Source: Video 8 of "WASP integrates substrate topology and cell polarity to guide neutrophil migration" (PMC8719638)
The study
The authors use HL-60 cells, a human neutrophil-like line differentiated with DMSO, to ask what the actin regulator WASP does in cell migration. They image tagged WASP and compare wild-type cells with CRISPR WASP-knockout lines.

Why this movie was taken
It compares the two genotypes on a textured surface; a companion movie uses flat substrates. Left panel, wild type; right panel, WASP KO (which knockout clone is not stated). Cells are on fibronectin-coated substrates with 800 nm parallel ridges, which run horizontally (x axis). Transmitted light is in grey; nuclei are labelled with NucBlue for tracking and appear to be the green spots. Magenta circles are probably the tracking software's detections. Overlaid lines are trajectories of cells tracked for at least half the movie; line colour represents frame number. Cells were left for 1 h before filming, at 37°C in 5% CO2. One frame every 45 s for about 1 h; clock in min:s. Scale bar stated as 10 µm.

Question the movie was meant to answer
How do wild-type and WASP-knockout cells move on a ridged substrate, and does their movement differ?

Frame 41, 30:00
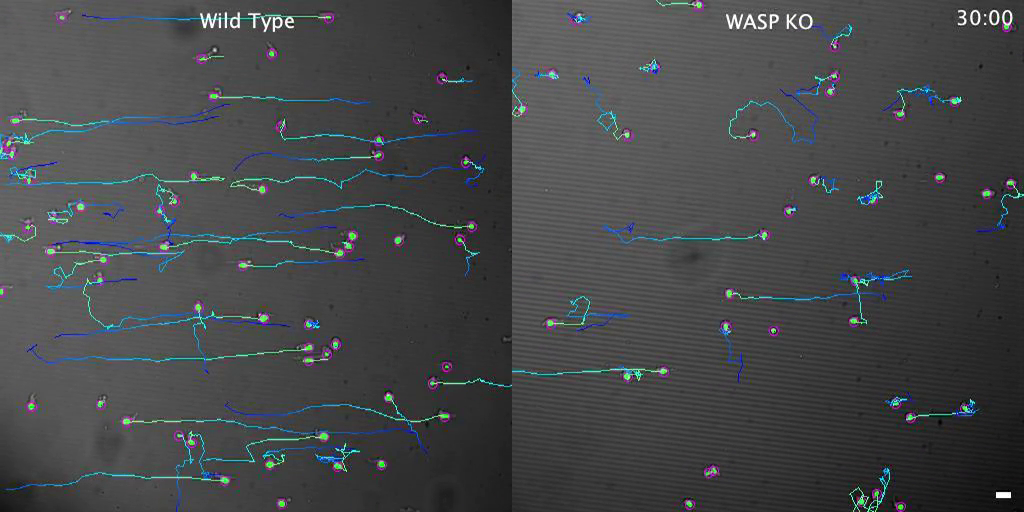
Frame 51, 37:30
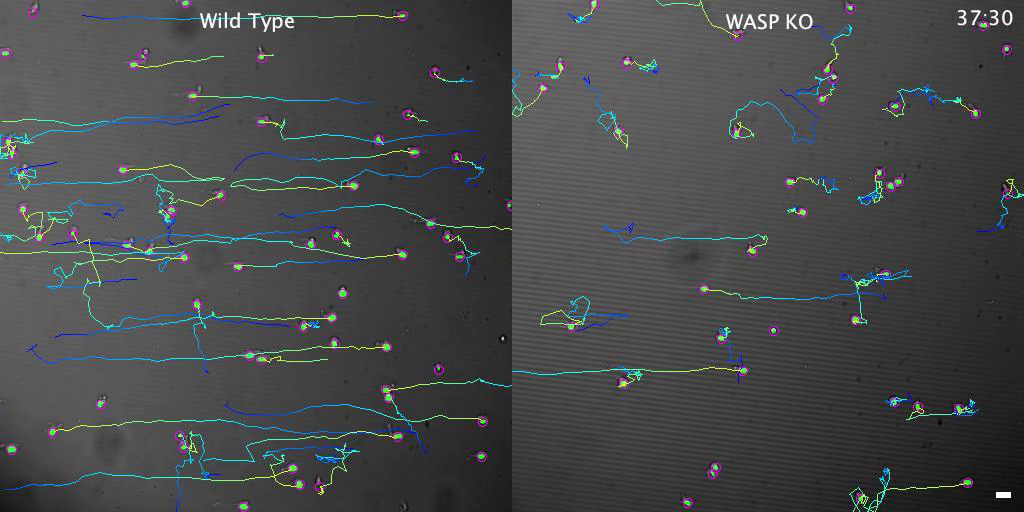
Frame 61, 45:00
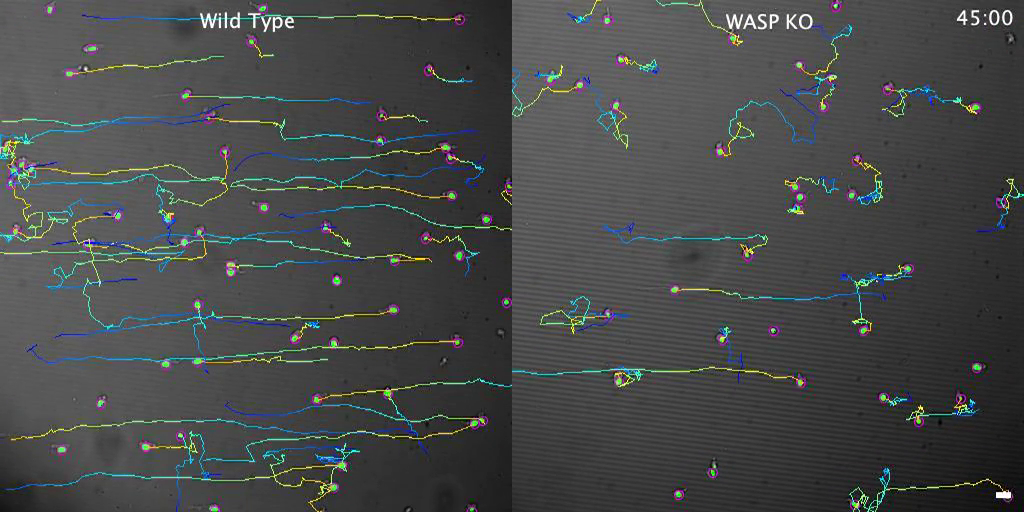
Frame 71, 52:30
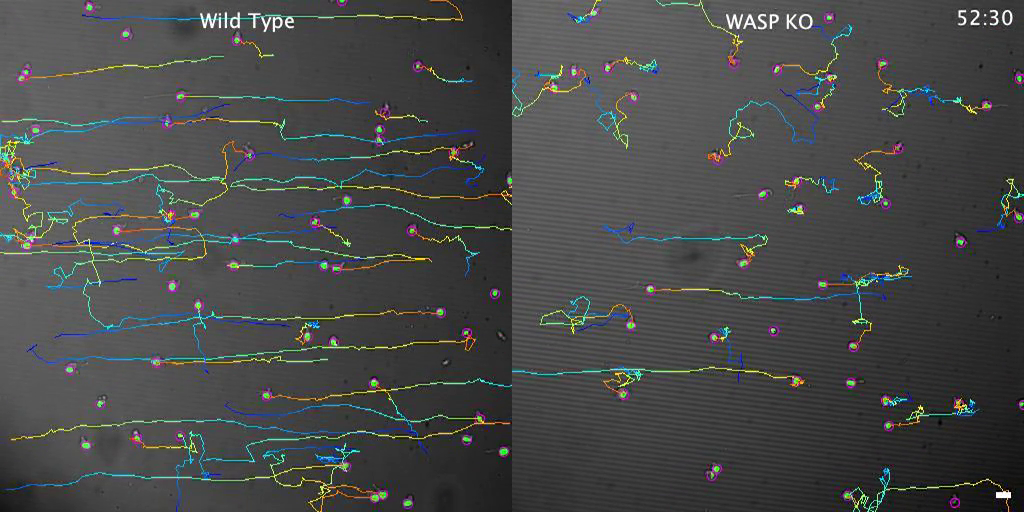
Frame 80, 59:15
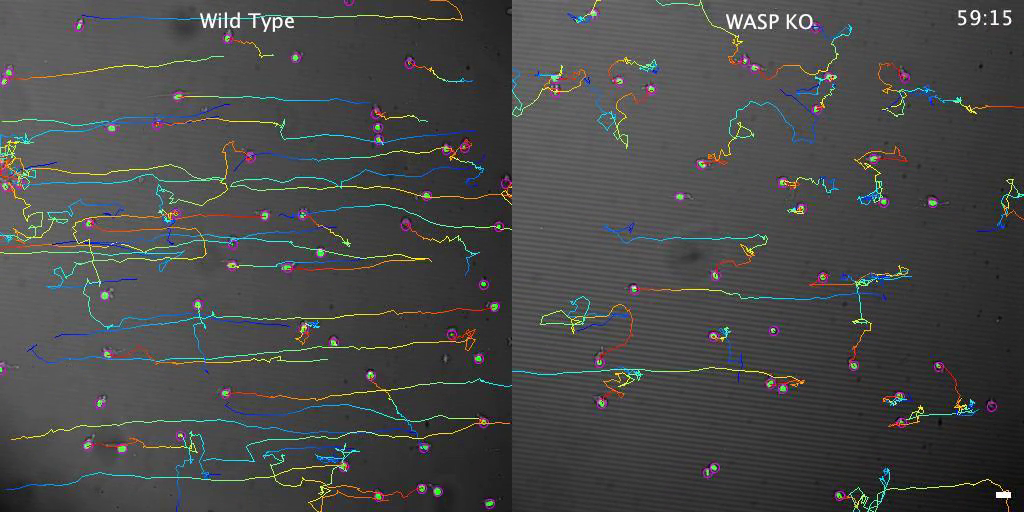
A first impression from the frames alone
A minority of knockout cells equal or exceed wild-type speed along the ridges, and the track filter hides several of them. One untracked knockout cell covers about 84 µm in 7.5 min (11 µm/min) and then another 55 µm along the axis, behind a thin leading process, while most knockout cells creep. This suggests two states, with WASP altering the chance of entering or keeping the fast one, rather than a uniform loss. Residual WASP, compensation by N-WASP, or a contaminating unedited cell could also explain it. Showing only long-lived tracks biases against fast cells that cross the field.

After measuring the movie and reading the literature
Cells lacking WASP run fast, but less often
On a ridged surface, a minority of neutrophil-like cells without WASP (14 of 64 tracks, against 63 of 116 normal ones) run along the ridges about as fast as normal cells do, but in this one movie they start such runs less often and stop them sooner.

Missing first: there is no second ridge movie, no second clone and no protein stain, so the ridge result rests on one field per genotype and its cause is untested. The proposed two discrete states did not hold up: knockout speeds fit one long-tailed distribution (p=0.21).

What is seen: most knockout cells creep, but 14 of 64 tracks exceed 10 µm/min along the ridges over 7.5 min, against 63 of 116 wild-type tracks. Twelve of 64 reach the median wild-type maximum and 3 of 64 the wild-type 90th percentile. The flagged runner is real and is the fastest stretch in either panel. Its thin process trails rather than leads.

The printed scale bar disagrees about twofold with the paper's ~665 µm field. Flat-substrate displacement matches the published plot only at the larger scale, so the reader's 11 µm/min is nearer 22.

The track filter hides fast stretches in both genotypes; the roughly threefold difference is unchanged without it. The paper discloses it.

During runs, knockout speed is not lower (13.0 vs 12.5 µm/min), although the threshold helps make them alike. Knockout cells continued 21 of 49 fast windows against 179 of 247, and started from 22 of 367 slow windows against 55 of 415. The direction held in all nine settings and without the three longest runners, but the interval for continuing touched zero in three settings. A hidden Markov fit supports shorter runs and not rarer starts, so loss of persistence is the firmer half. Knockout runs are faster on ridges than on flat, from which I infer that some contact guidance survives without WASP.

Single knockout cells switch between creeping and running, but wild-type cells do too, so contaminants are not excluded: a 25-30% wild-type-like mixture fits nearly as well in two of three analyses. The argument against is the paper's validation, with clonal frameshifts and no WASP band. N-WASP or WAVE compensation cannot be judged from pixels.

The source already states that persistent ridge migration is less frequent in knockouts and plots the aligned minority in Fig. 7E and G. What is left is the separation of run speed from run duration and onset. The nearest outside precedent is WASp-deficient macrophages, whose protrusions are short-lived but not slow. This is a modest new case of a known kind, testable on the authors' deposited tracks for both clones.

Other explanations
1. Contaminating unedited cells. AGAINST: Fig. S1 F,G shows two clonal frameshift lines with no WASP band. FOR/NOT EXCLUDED: a 25-30% WT-like mixture fits nearly as well as one homogeneous KO population in two of three window offsets (log-likelihood -158.1 vs -157.5; -132.5 vs -132.5) and worse in the third (-135.1 vs -132.0). Switching within a cell does not exclude it, since WT cells switch too. Likelihood 0.05.

2. Stable differences between KO cells (N-WASP or WAVE compensation, differentiation). FOR: variance of run fraction among KO tracks exceeds a homogeneous model in two of three offsets (p=0.04, 0.05, 0.42). AGAINST it being KO-specific: WT shows stronger excess (p<=0.001). N-WASP level is not visible. Likelihood as an added contribution 0.4.

3. One continuous population with a long tail. FOR: KO Silverman p=0.21. Likelihood 0.5; compatible with shorter runs.

4. The track filter makes the genotype difference. AGAINST: the ~3.2-fold difference is the same without it. Likelihood 0.03.

5. Linking errors. Main runners checked by eye. The denser WT panel should suffer more identity swaps, which would shorten WT runs (inference), so the bias is conservative. Likelihood 0.05.

6. Field-to-field variation or local substrate differences, since each genotype is one field. Not testable here; the paper's averages over three experiments and two clones agree in direction. Likelihood as main cause 0.1.

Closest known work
PMC8719638 (source, passages opened): already reports fewer persistent ridge-aligned KO migrations. Left as new: run speed not reduced, run duration and onset separated, the filter's effect.

PMC3261183 (passages opened; nearest outside paper): WASp-deficient macrophages towards CSF-1 start protrusions late and do not sustain them, while protrusion rate is increased. Same logic (persistence lost, rate not); differs in cell type, chemoattractant, and protrusion rather than whole-cell runs.

PMC5647329 (passages opened): lung T cells alternate confined and fast straight motion, ROCK-dependent. Same kind of intermittency; other gene and setting.

PMC9092214 (passages opened): HL-60 actin waves on nanoridges; no WASP knockout in the passages returned.

PMC5614560 (passages opened): WASP in HL-60 protrusions; not this question.

PMC7237209 (abstract opening only): T-cell speed-turning continuum; supports rival 3.

PMC10110959 (abstract opening only): motility modes and transitions in dendritic cells.

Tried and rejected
The printed scale bar as right (disagrees with stated field and flat MSD). Filter bias as cause of the genotype difference (ratio unchanged). The runner's 'leading process' (it trails). Bimodal KO speeds (not supported). Excluding contaminants by kinetics (mixture fits nearly as well). One or a few extreme runners driving the result (removing three leaves it). Searches on track-duration bias and WASP on ridges found nothing closer.

